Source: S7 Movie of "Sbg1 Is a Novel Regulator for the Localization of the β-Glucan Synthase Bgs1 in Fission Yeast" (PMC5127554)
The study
The authors ask how Bgs1, the enzyme that makes linear 1,3-β-glucan for the primary septum, is controlled and placed in Schizosaccharomyces pombe cells. They compare cells lacking individual proteins, using live spinning-disk confocal imaging of germinated spores from dissected tetrads.

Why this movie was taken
To follow Bgs1 in cells lacking the essential F-BAR protein Cdc15, beside wild-type cells. Top row: wild type (WT); bottom row: cdc15Δ. Columns, left to right, judged from the colours: GFP-Bgs1 in grey, Rlc1-tdTomato in grey, merge (GFP-Bgs1 green, Rlc1-tdTomato red), and transmitted light. Rlc1 is the myosin regulatory light chain, used as a contractile-ring marker. Spores germinated on rich YE5S agar and were imaged 24 h after tetrad dissection. One frame every 10 min, 66 frames; the printed clock (h:min) runs from 00:00 to 10:50. No scale bar is visible.

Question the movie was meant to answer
Where is Bgs1 over time in cells with and without Cdc15, and how does its position relate to that of Rlc1?

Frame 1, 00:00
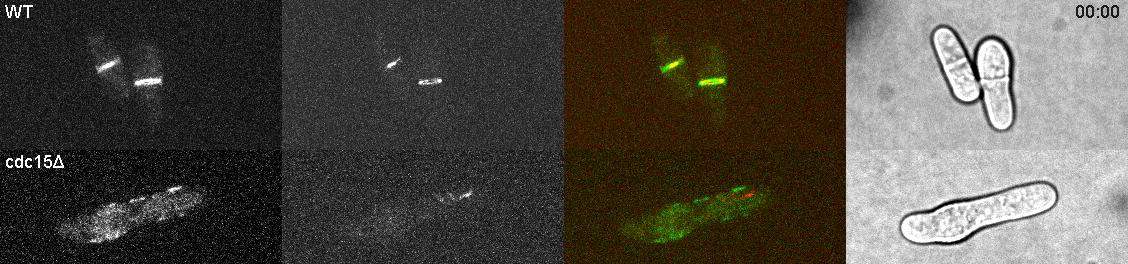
Fission yeast divides by coupling an actomyosin ring, marked here by the myosin light chain Rlc1, to inward growth of a cell wall septum. Bgs1, a multi-pass membrane enzyme, reaches the division plane on secretory vesicles and spins linear 1,3-β-glucan into the primary septum behind the closing ring. From other work, the F-BAR protein Cdc15 binds membrane and ring components and helps attach the ring to the plasma membrane (PMC9904764); the movie asks whether Bgs1 still finds and holds its place without it.

Both wild-type cells are already in cytokinesis: Bgs1 is concentrated in one band across each middle, where transmitted light shows a septum line. In the left cell Rlc1 spans less width than Bgs1, as expected if the ring has constricted while Bgs1 stays on the membrane lining the new septum. The right cell's ring is still wide, so it is probably at an earlier stage.

The cdc15Δ cell is long and shows no septum, consistent with growth continuing despite failed division. Its Bgs1 is spread through the cytoplasm in puncta, probably partly on internal membranes, with cortical patches along one flank of the narrower half and a longer one along the opposite flank of the broad half. Rlc1 forms a short, irregular strand beside the first patches, hardly overlapping them, rather than a transverse ring.

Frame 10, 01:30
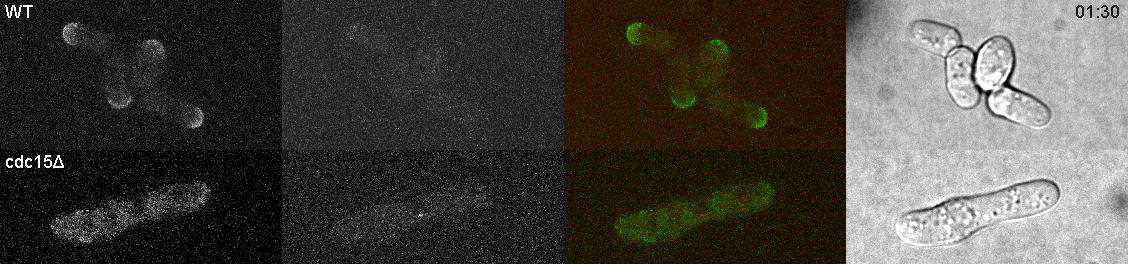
The wild-type cells complete division and return Bgs1 to polarised growth. The right cell's Rlc1 ring closes to a spot by about 00:30 and is gone by 00:40, while Bgs1 still spans the septum, so the enzyme outlasts the ring that guided it. The left pair has swung apart by 00:50 and the right pair by 01:00, probably after glucanases digested the primary septum. Bgs1 lingers on some new ends, then by 01:20 caps the old end of each of the four daughters. This fits the known rule that fission yeast first regrows from old ends, and probably reflects endocytic removal from the division site plus actin-guided delivery to tips.

The cdc15Δ cell builds no septum and barely lengthens. Its Rlc1 gathers into compact, shifting spots and short rows of specks, and is weak by 01:30, suggesting that myosin filaments collapse together without a stable ring. The cortical Bgs1 patches near the Rlc1 strand are largely lost by 00:20, whereas the patch on the broad half, where no Rlc1 structure forms, lasts until about 00:50. Bgs1 then stays mostly in cytoplasmic puncta, only faintly enriched at the tips at times and not following the Rlc1 spots.

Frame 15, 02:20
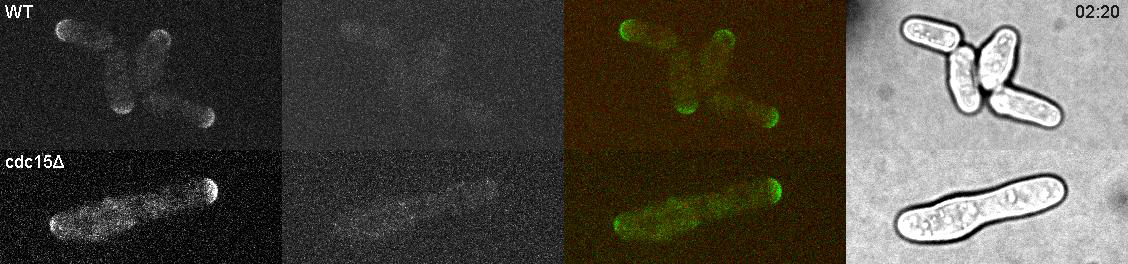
The cdc15Δ cell loses its myosin structures and turns to polarised growth, still without a septum. Rlc1 first gathers again: a cluster at 01:40, a tiny loop much narrower than the cell at 01:50, and two neighbouring spots at 02:00, then little but diffuse signal by 02:20. Myosin can therefore still cluster without Cdc15, but here it makes no lasting cell-wide ring. Bgs1 does not clearly concentrate at any of these structures.

As Rlc1 declines, Bgs1 builds up at one tip at 02:10, and by 02:20 it forms a strong cap there and a weaker one at the opposite end. The cell begins to lengthen at the same time. Delivery of Bgs1 to tips can thus work without Cdc15. The switch probably reflects a return to interphase, when actin cables direct vesicles to the ends.

The wild-type daughters keep Bgs1 at their old ends and lengthen slightly, with no Rlc1 ring, as expected in interphase.

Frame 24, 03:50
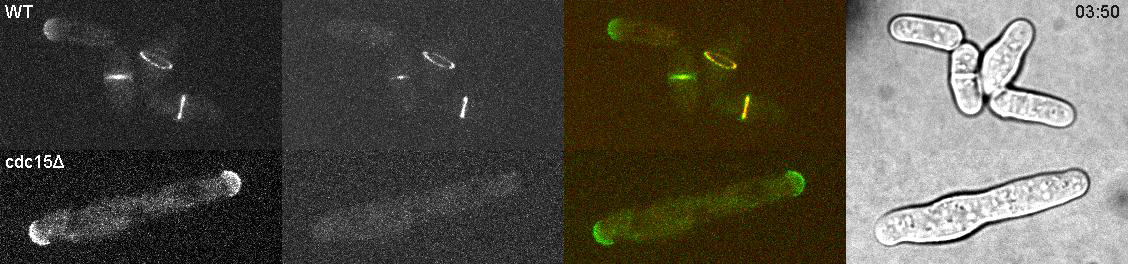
The wild-type daughters enter a second division, and three of the four move Bgs1 from their old ends to the cell middle. Rlc1 arrives first each time. In the most advanced cell it marks the middle by 02:30, with no Bgs1 there yet; Bgs1 is faint at 02:40 and strong by 02:50, as its tip cap disappears. In the two neighbours, Rlc1 appears as scattered spots, probably ring precursors, which become rings before Bgs1 fills in about 10 to 20 min later. The leading ring shrinks almost to a point by 03:50, while Bgs1 spans the new septum, repeating the first division. The fourth cell keeps its tip cap and is still in interphase.

The cdc15Δ cell now grows fast, lengthening by about a quarter between 02:20 and 03:50, after barely lengthening in the first two hours. Its weaker Bgs1 cap strengthens by about 02:40 to roughly match the other, and both ends extend, so growth is bipolar. Rlc1 makes only a few brief specks, the last at 03:10, and is otherwise diffuse. This is probably continued interphase rather than another failed ring, and does not yet test Bgs1 targeting to the division site.

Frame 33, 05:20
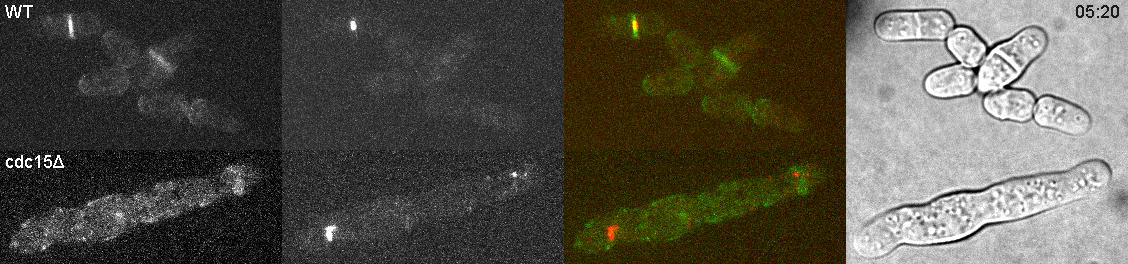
The cdc15Δ cell resumes cytokinesis-like behaviour, probably after another mitosis, and can assemble actomyosin but cannot hold it. By 04:30 Rlc1 forms one near-transverse band toward one end, much like a ring, and a branched network in the other half. Both are still present at 04:40, without Bgs1, and have collapsed into spots by 04:50, so Cdc15 seems to matter more for keeping a ring anchored than for gathering myosin. The Bgs1 caps weaken at 04:40 and are gone at 04:50, and cell lengthening stops with them. Bgs1 leaves the tips about 20 min after the myosin band appears, much as in wild type, but by then the band has collapsed. Bgs1 joins the collapsed spots at 04:50, more strongly at the smaller, dimmer one, which argues against simple bleed-through, and stays with the larger spot through 05:10 before weakening there by 05:20. The rest spreads into cortical patches along both flanks, with a collar-like patch behind one tip beside small Rlc1 specks. No septum is visible.

Three wild-type rings finish closing and two pairs separate. The fourth cell also divides: Rlc1 spots at 04:00, a ring by 04:10, faint Bgs1 at 04:20 and strong Bgs1 by 04:30.

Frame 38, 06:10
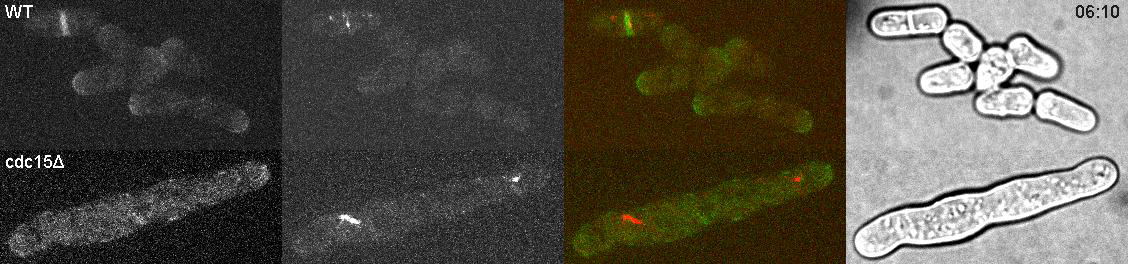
The wild-type cells finish this division round and return Bgs1 to growth. The third pair splits between 05:50 and 06:00, and one daughter swings sharply aside. This is probably turgor snapping the last cell wall once the primary septum has been digested. Other daughters cap their outer ends with Bgs1 by 05:40. In the late fourth cell, the Rlc1 ring shrinks after 05:30 to compact spots at 05:50 and breaks into weaker, scattered specks from 06:00, while Bgs1 still spans the visible septum. Again the synthase outlasts the ring.

In the cdc15Δ cell, myosin keeps gathering and breaking up without closing anything. The larger Rlc1 cluster splits into several spots at 05:50, then rejoins as a short strand that lies obliquely to the cell axis by 06:10; the cluster nearer the other end persists as one or two spots. Bgs1 is still weakly enriched at some of these clusters until about 05:50, but not clearly at either by 06:10, although Rlc1 there stays bright. Its cortical patches fade by 05:50, leaving mostly diffuse signal with faint tip enrichment, and no septum forms. The colocalisation therefore decays over about an hour: clustered myosin alone does not hold Bgs1 here.

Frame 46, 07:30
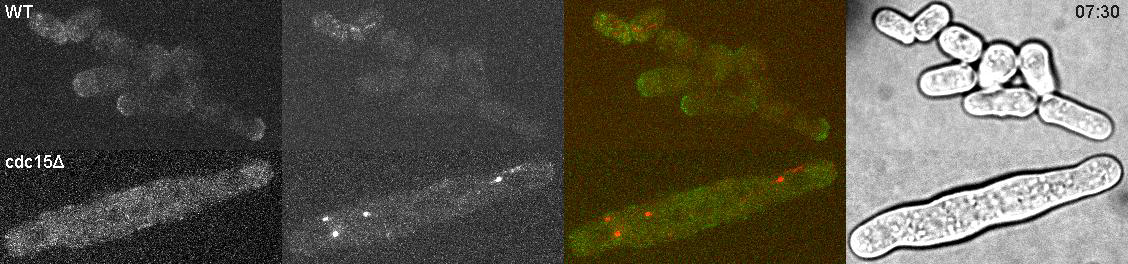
The late wild-type division ends with a slow separation. Its septum and fading Bgs1 band persist until 07:20, and the daughters hinge apart by 07:30, about 90 min after the ring broke up, compared with roughly 20 min in the right cell of the first round. Final wall digestion or splitting is therefore probably what held them together. The new daughters show scattered Bgs1 puncta, perhaps vesicles or endosomes, and Rlc1 spots that form no ring. Older daughters keep Bgs1 at outer tips, consistent with interphase growth.

The cdc15Δ cell keeps myosin clustered but cannot organise it. The oblique Rlc1 strand clumps by 06:20, then splits and regroups, leaving three spots by 07:30; the other cluster shifts between spots and a short strand, ending with a thin tail along the cell's long axis. This has lasted since 04:30, roughly twice a wild-type ring's lifetime, perhaps because cytokinesis signalling stays on when division fails. Bgs1 remains diffuse with only faint tip enrichment and no marked concentration at these clusters, and no septum forms. Without Bgs1 tip caps the cell hardly lengthens but becomes about a tenth wider than at the start of this myosin phase, so it now swells more than it extends.

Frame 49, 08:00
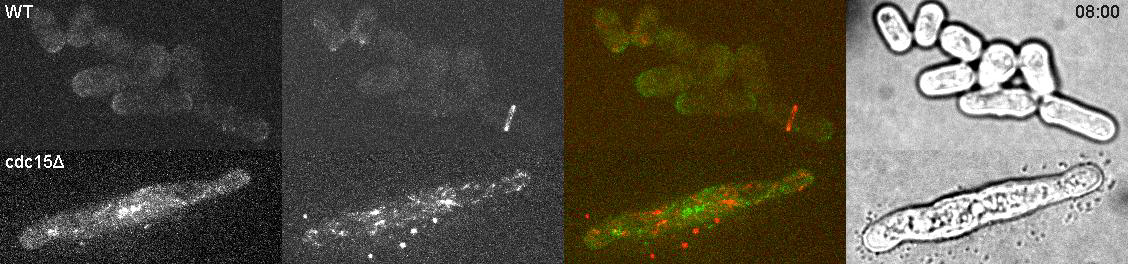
The cdc15Δ cell probably lyses between 07:50 and 08:00. It abruptly shrinks and narrows, its interior turns coarse and dark, and particles lie outside it, all consistent with a breached envelope and lost turgor. Several Rlc1-bright spots also lie outside, perhaps expelled myosin clumps. A weak wall after prolonged growth without septation is a plausible cause, but no rupture point is visible. Until 07:50 its myosin kept regrouping into short strands and spots while Bgs1 stayed diffuse. The new bright Bgs1 clumps and scattered Rlc1 streaks therefore probably reflect crowding and collapse of dying cytoplasm, and say nothing about targeting.

One older wild-type daughter enters a further division. Rlc1 appears as scattered mid-cell spots at 07:40, an irregular band at 07:50 and a compact transverse ring by 08:00, the coalescence the mutant could not sustain. Its Bgs1 tip cap weakens to a few puncta, but Bgs1 has not yet filled the ring, again placing myosin first.

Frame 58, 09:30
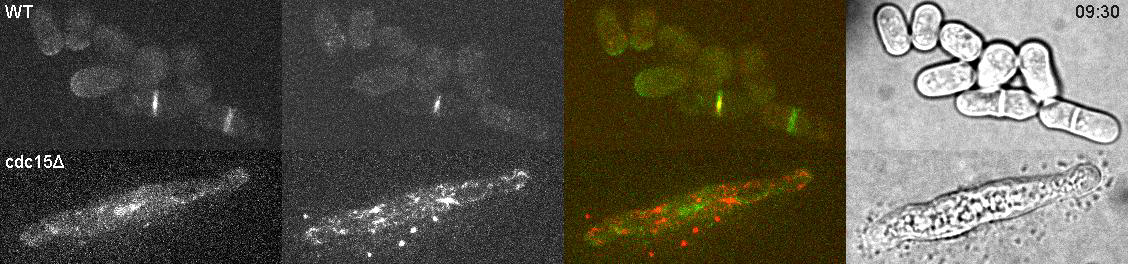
Two wild-type daughters run through cytokinesis one after the other, again with myosin leading. In the first, Bgs1 joins the Rlc1 ring weakly at 08:10 and strongly by 08:20, as expected if vesicles deliver it to the membrane at the ring. The ring then shrinks to a small spot by 09:10 and leaves only a few specks by 09:30, while Bgs1 still spans the visible septum, now dimmer and more diffuse. Its neighbour has Rlc1 spots at 08:10, a faint ring at 08:20, weak Bgs1 there at 08:30 and a strong band by 08:40, after losing its tip caps. By 09:30 its ring is short and Bgs1 is brightest in the centre, where Rlc1 remains. Bgs1 therefore seems to concentrate at the closing edge while some stays on the membrane behind it.

The cdc15Δ cell is almost certainly dead: its Rlc1 streaks, expelled spots and Bgs1 clumps barely move, unlike its earlier regrouping myosin, and its outline stays the same length while its interior grows more granular. Persisting signals are remnants, not evidence about Bgs1 targeting.

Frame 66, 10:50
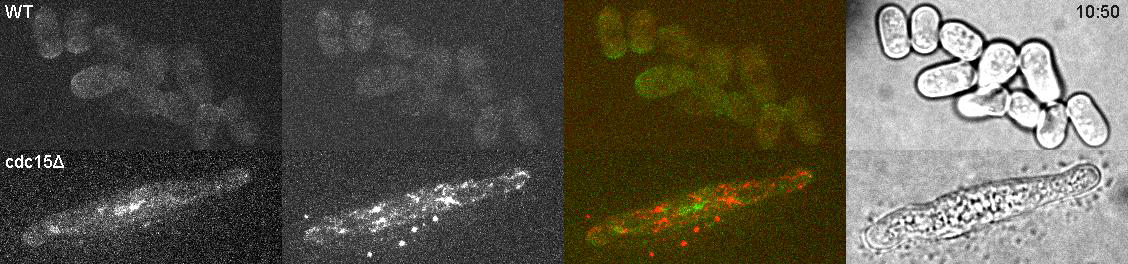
The last two wild-type divisions finish in order, with the synthase again outlasting the ring. In the later cell, Rlc1 shrinks to a small spot by 09:40 and is gone by 09:50, while Bgs1 still spans the septum and fades through 10:30, probably as endocytosis removes it once the septum is built. The earlier pair has hinged apart by 10:00 and the later pair by 10:40, each within about an hour of its ring breaking up, so the 90-min delay seen before looks like an outlier. The newest daughters show weak, mostly diffuse Bgs1, faintly marking some new ends, and have not built clear growth caps, whereas some older cells keep faint ones. The other six second-round daughters have not divided again, the oldest more than six hours after separating, although the first round needed only about 1.5 to 3 h to form new rings. The colony has probably slowed, from light exposure or local conditions, which also matters when judging the mutant's death.

The cdc15Δ remnants stay essentially fixed, as expected of a dead cell. While alive, this one cell could cap its tips with Bgs1 and cluster myosin, and Bgs1 reached collapsed myosin for a time, but it never held Bgs1 at a stable ring or made a visible septum. Cdc15 is therefore probably needed, directly or through ring stability, to keep Bgs1 at the division site.

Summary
Wild-type fission yeast alternates between two uses of Bgs1. In interphase it caps growing tips; in division it leaves the tips for the cell middle, where a myosin ring (Rlc1) has already formed, and builds septum behind the closing ring. The first divisions were under way at 00:00 and separated by 01:00. All four daughters divided again between about 02:30 and 07:30, and two of the resulting eight cells divided once more between 07:40 and 10:40. In each division whose start was visible, Rlc1 arrived first; Bgs1 appeared about 10–20 min later, was strong by 20–30 min, spanned the septum, and outlasted the ring.

The cdc15Δ cell never made a visible septum and grew in one burst. It barely lengthened until about 02:10, while Rlc1 formed collapsing spots; it then lengthened by more than half by 04:40, while Bgs1 capped both tips and Rlc1 was mostly diffuse. Rlc1 reassembled at 04:30 as a near-transverse band plus a network, both collapsed by 04:50; the caps vanished and lengthening nearly stopped. Myosin then regrouped for about three hours while Bgs1 became mostly diffuse and the cell swelled. The cell probably lysed between 07:50 and 08:00, shrinking about 15% in length; later signals are remnants.

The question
The movie answers this clearly for wild type and only partly for cdc15Δ. Wild-type Bgs1 moves from tips (02:20) to the Rlc1 ring (02:40–02:50) and remains across the septum after the ring breaks up (06:10); the ring precedes Bgs1 at 08:00. Without Cdc15, Bgs1 reaches tips (02:20) but is mainly cytoplasmic or in cortical patches during myosin clustering. It lay beside the Rlc1 strand at 00:00, was absent from the ring-like band at 04:30–04:40, joined the collapsed myosin strongly from 04:50 to 05:10 and weakly until about 05:50, and was no longer clearly concentrated there at 06:10. Bgs1 therefore never settles at a division site. Other work proposes that Cdc15 helps carry Bgs1 to the cell middle (cited in PMC5066963 and PMC4833314), but because no ring lasted, this movie cannot separate a direct role in delivery or retention from an indirect effect of ring failure. Only one mutant cell was followed, and it died.

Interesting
First, the cdc15Δ cell alternated between myosin clustering with little growth and Bgs1-capped fast growth, lengthening about eight times faster while capped. The cell cycle may continue despite failed division, with the later three-hour clustering reflecting prolonged cytokinesis signalling. I am fairly confident in the alternation, less in the cause. Spindle-pole and Sid2 or Cdc7 markers would test it.

Second, Bgs1 left the tips about 20 min after the myosin band appeared, close to wild-type timing, but met already collapsed myosin and stayed strongly for about 20 min. Timing and some delivery may therefore survive while retention fails, but this is one event and my confidence is low. Faster imaging with a vesicle marker, plus FRAP of Bgs1 in more mutant cells, could separate delivery from retention.

Third, the mutant widened while hardly lengthening, then shrank abruptly and released particles by 08:00. Lysis is likely; a weak wall is a guess. Most wild-type cells also stopped dividing late in the movie, so phototoxicity is a real alternative, as is spore-derived protein running out. Sorbitol support, a dye-entry assay and unilluminated controls would distinguish them.

